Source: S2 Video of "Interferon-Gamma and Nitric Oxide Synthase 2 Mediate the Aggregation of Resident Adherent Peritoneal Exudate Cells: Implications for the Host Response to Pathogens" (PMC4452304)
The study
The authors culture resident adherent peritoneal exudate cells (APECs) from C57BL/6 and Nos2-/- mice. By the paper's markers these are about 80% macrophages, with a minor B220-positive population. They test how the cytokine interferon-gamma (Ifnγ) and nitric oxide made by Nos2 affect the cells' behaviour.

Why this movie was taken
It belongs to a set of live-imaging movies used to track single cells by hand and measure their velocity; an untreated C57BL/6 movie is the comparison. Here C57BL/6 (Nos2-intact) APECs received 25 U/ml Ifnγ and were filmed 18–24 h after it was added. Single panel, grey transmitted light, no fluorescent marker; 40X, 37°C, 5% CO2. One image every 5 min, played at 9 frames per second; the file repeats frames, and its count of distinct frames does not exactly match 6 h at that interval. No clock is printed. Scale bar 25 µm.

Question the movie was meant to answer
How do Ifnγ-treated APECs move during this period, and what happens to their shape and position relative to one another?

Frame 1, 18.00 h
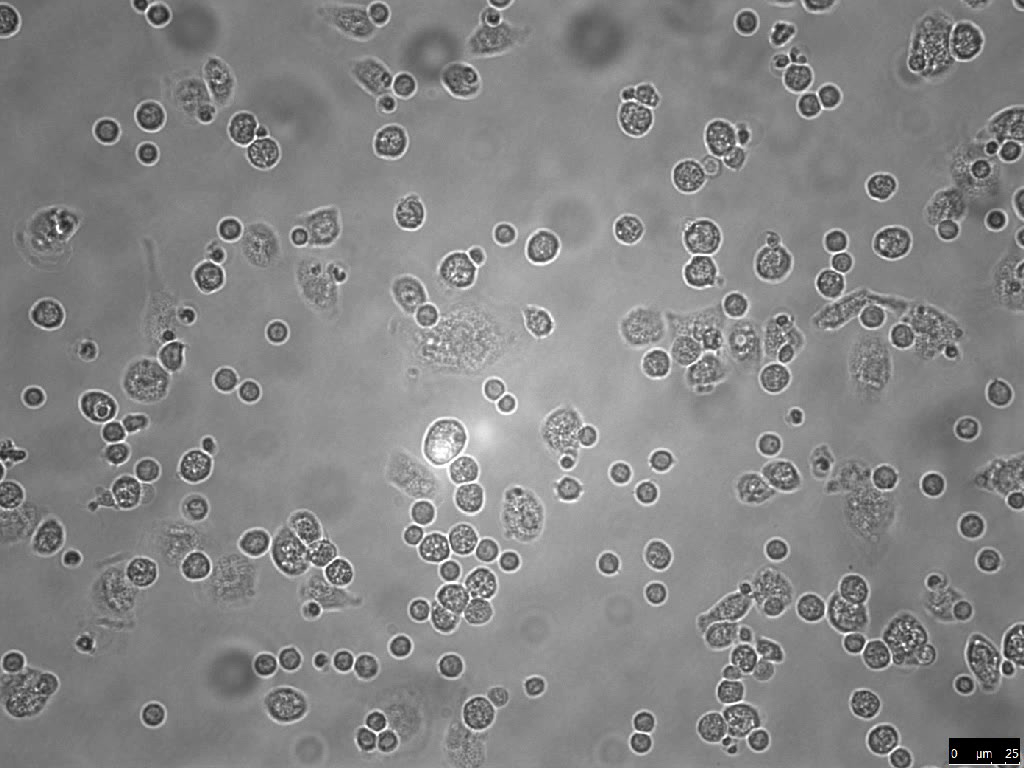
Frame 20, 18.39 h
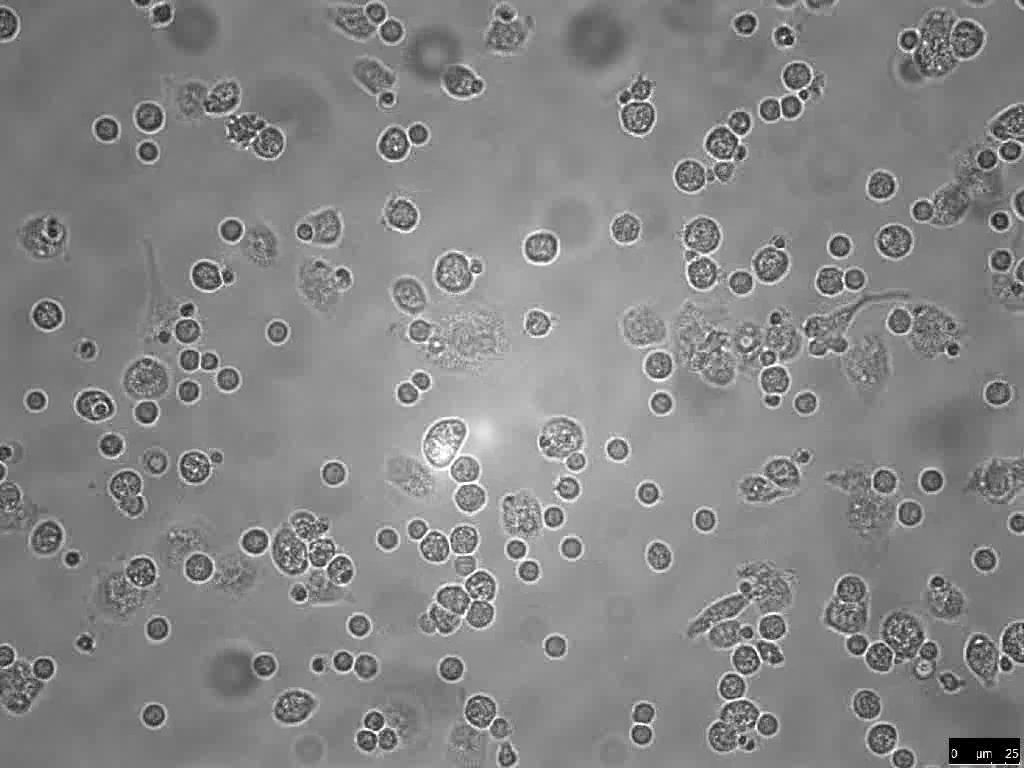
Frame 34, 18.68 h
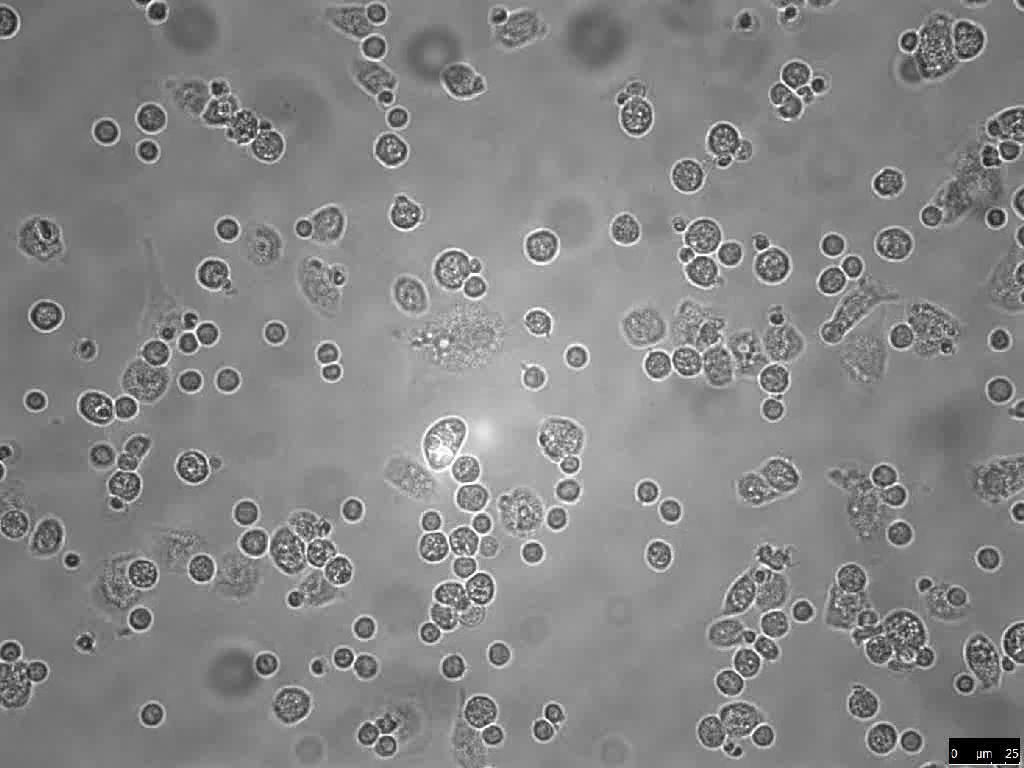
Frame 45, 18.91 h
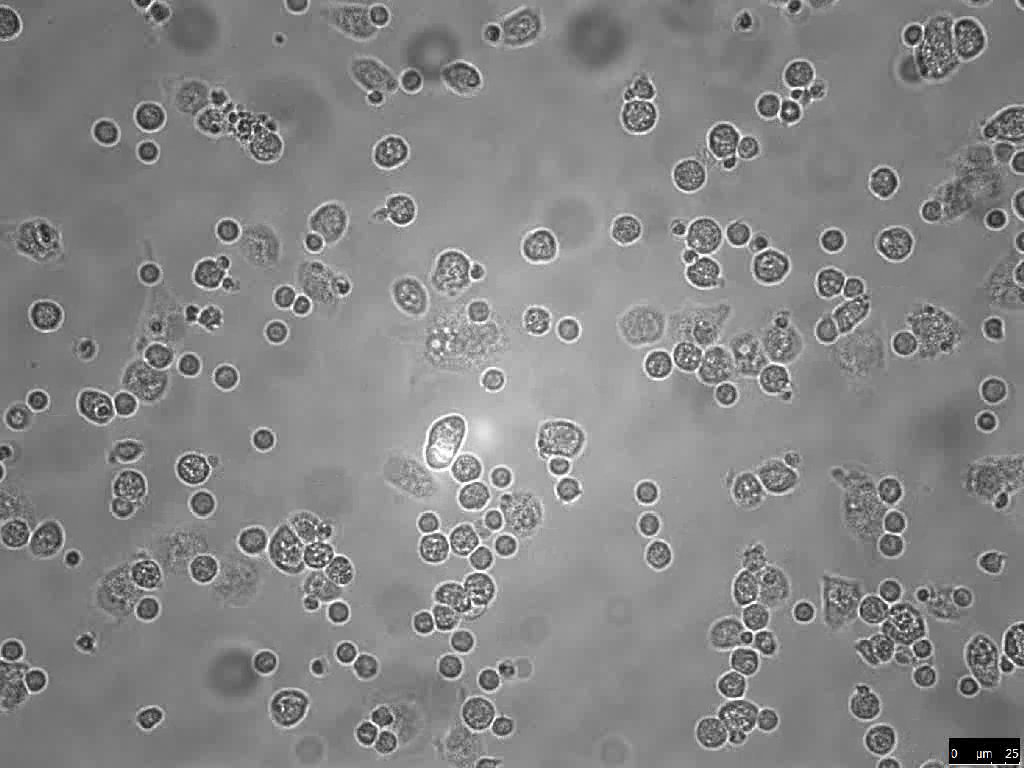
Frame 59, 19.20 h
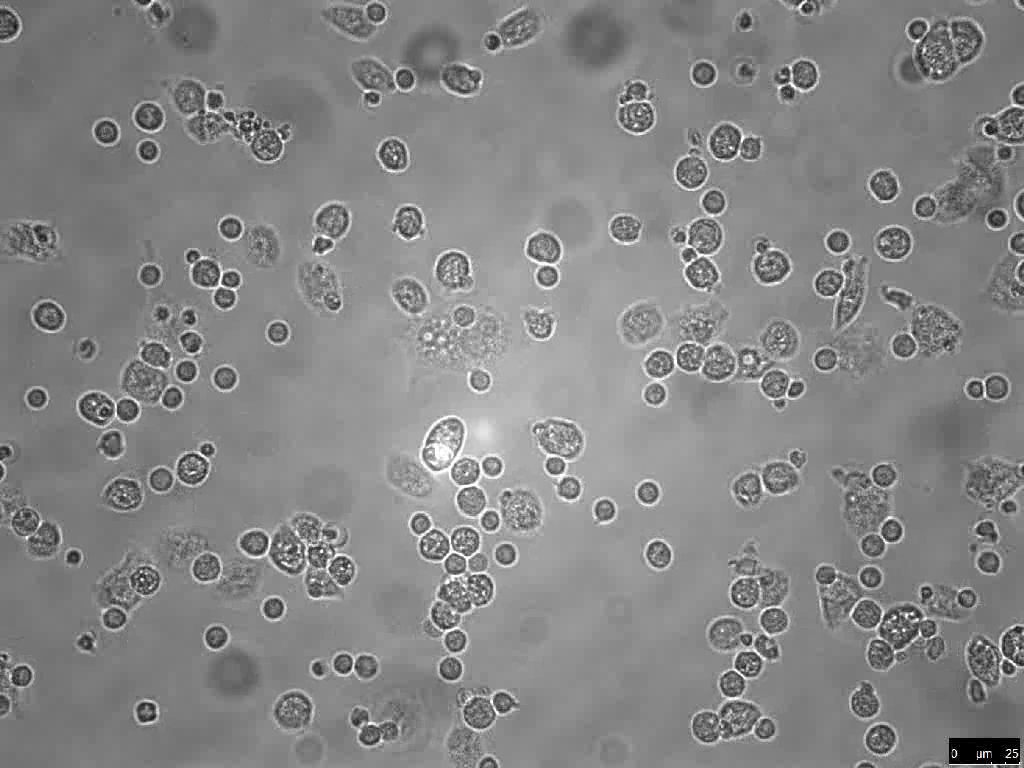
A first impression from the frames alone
One shared heading lasts through the film, while identical-looking neighbours never move. Seen in frames and counted earlier: 71 of 84 small-cell paths longer than 25 µm point into the same quarter. Some similar round cells, including isolated ones right of centre, keep their places from 18 to 24 h. Inference: slow fluid movement acting on unequally attached cells explains this best, with stops at larger cells reflecting weak adhesion. A directional cue followed by only some cells is not excluded, because some shape-changing cells also use the heading. If it is drift, hand-tracked velocities from this dish partly measure detachment and flow, not crawling.

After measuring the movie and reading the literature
Loose round cells slide one way, probably passively
In a dish of interferon-treated mouse belly-cavity cells, 60 of 69 long paths of round cells head toward the upper left while some similar cells stay put all film, which looks more like loose cells being carried or rolling than cells steering themselves, though the cause was not tested directly.

The cause of this movement could not be tested directly: there was no bead or debris to follow, and a test for distant cells changing speed together came out negative, with low power. The movement itself is clear.

Most cells in this interferon-treated dish hold their places, but some round cells, many about lymphocyte size, travel tens of micrometres. In a fresh automatic count, 60 of 69 tracks covering more than 25 µm point within 45° of one heading, left and up in the image. With a looser criterion, any straight run of three steps, 83 of 131 cells do so. The stage is not moving, because static cells do not shift. The heading is present in each third of the film, although it wanders and runs fall from 173 to 52. Seven of 14 small round cells tracked for nearly the whole film never strayed more than 4 µm. Movers rarely pass close to an isolated motionless twin, 18 of 353 runs.

Small steps have no preferred direction; order rises with step size, from 0.02 to 0.72. Fast cells stay nearly as round as motionless ones, and 34 of 71 long tracks with a run also hold still for a while. The four large round cells that travelled far share the heading. This fits loosely attached cells carried, or rolling, between periods of sticking.

Interferon is not needed for a heading. Untreated C57BL/6 cells show one too, weaker and about 64° away, and it disappears in the middle of that film. Untreated Nos2-null cells show a weak one in another direction; the remaining three movies show none, with few runs.

Several results do not help the passive reading. Contacts with large cells are barely more on the upstream side, 54 of 91, and shorter steps of large cells show little order. The cytochalasin dish, where crawling should stop and drift remain, shows no heading among 45 cells. Flow may differ between dishes, so this is not decisive, but a cue followed by some cells stays possible.

The paper computes velocity from hand tracks and calls C57BL/6 motility random. Its velocity plot has no direction, and the supplementary track plots could not be displayed. Which cells were chosen is unknown, so drift may or may not enter its numbers. That fluid drift can mimic directed migration is already described for T cells in tissue. One companion movie's clock gives 2.5 min per image, not 5. This is a real pattern, most probably a culture artefact of modest interest.

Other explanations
1) Rolling down a slightly tilted well: about a third of the passive total. For: long-lasting heading, no shared speed fluctuation. Against: headings differ between dishes and wander by 50° in this one, though wells may seat differently. Not separable from flow here.
2) Directed crawling of a subset toward a cue: about 20%. For: only some cells move; medium-size ones most; no drift in the cytochalasin dish; 10% of fast steps go the opposite way. Against: round outline, 4 of 4 far-travelling large round cells share the heading, a biased untreated dish.
3) Guidance along surface grooves: about 5%. Vertical paths are visible in S1, but the bias here is one-way.
4) Tracking or sampling bias: about 4%. Against: the same linker gives no shared heading in S4-S6 and the first reader's count agrees; the detector for those movies was different, since their contrast is reversed.
5) Stage drift: about 1%; static cells stay fixed.
The claim that shape-changing cells use the heading is untested: 1 of 19 trackable elongated objects moved over 7 µm, and the same segmentation recovered only 3 round travellers over 15 µm.

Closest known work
PMC4334969 (passages opened): T-cell tracking in live tissue; says global drift, including from fluid flow, can make one overestimate mobility or wrongly infer directed migration, and should be measured with passive particles. Same pitfall and remedy; differs in being tissue, with drift of the whole sample rather than of loosely attached cells only. PMC4452304 (source, passages opened): same cells, velocity only, motility called random. PMC5018081 (not opened, opening text only): drift correction of hand tracks in kidney explants. Four searches found no report of it in peritoneal cultures. Left as new: only the detection of this bias in these particular movies.

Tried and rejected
Synchrony of distant movers: not detected, low power; an earlier version that included touching cells gave a small positive value (c=0.026) that was not kept once restricted to isolated cells. Touching or near cells did covary (c=0.162 within 80 px), but isolated near ones did not (c=-0.032). Debris: spots were mostly texture of flat cells. Elongated cells: too few, weak positive control. Heading turning across the field: about 30° per 1000 px, interval -1 to 57, not significant. Opposite heading of larger cells in S1 (pooled runs): not significant by cell, 22 cells, p 0.14. Mean step of all tracked round cells, 1.54 µm here and 1.81 in S1, is closer than the paper's velocities, but cell selection differs, so it is not a test of the paper's result.

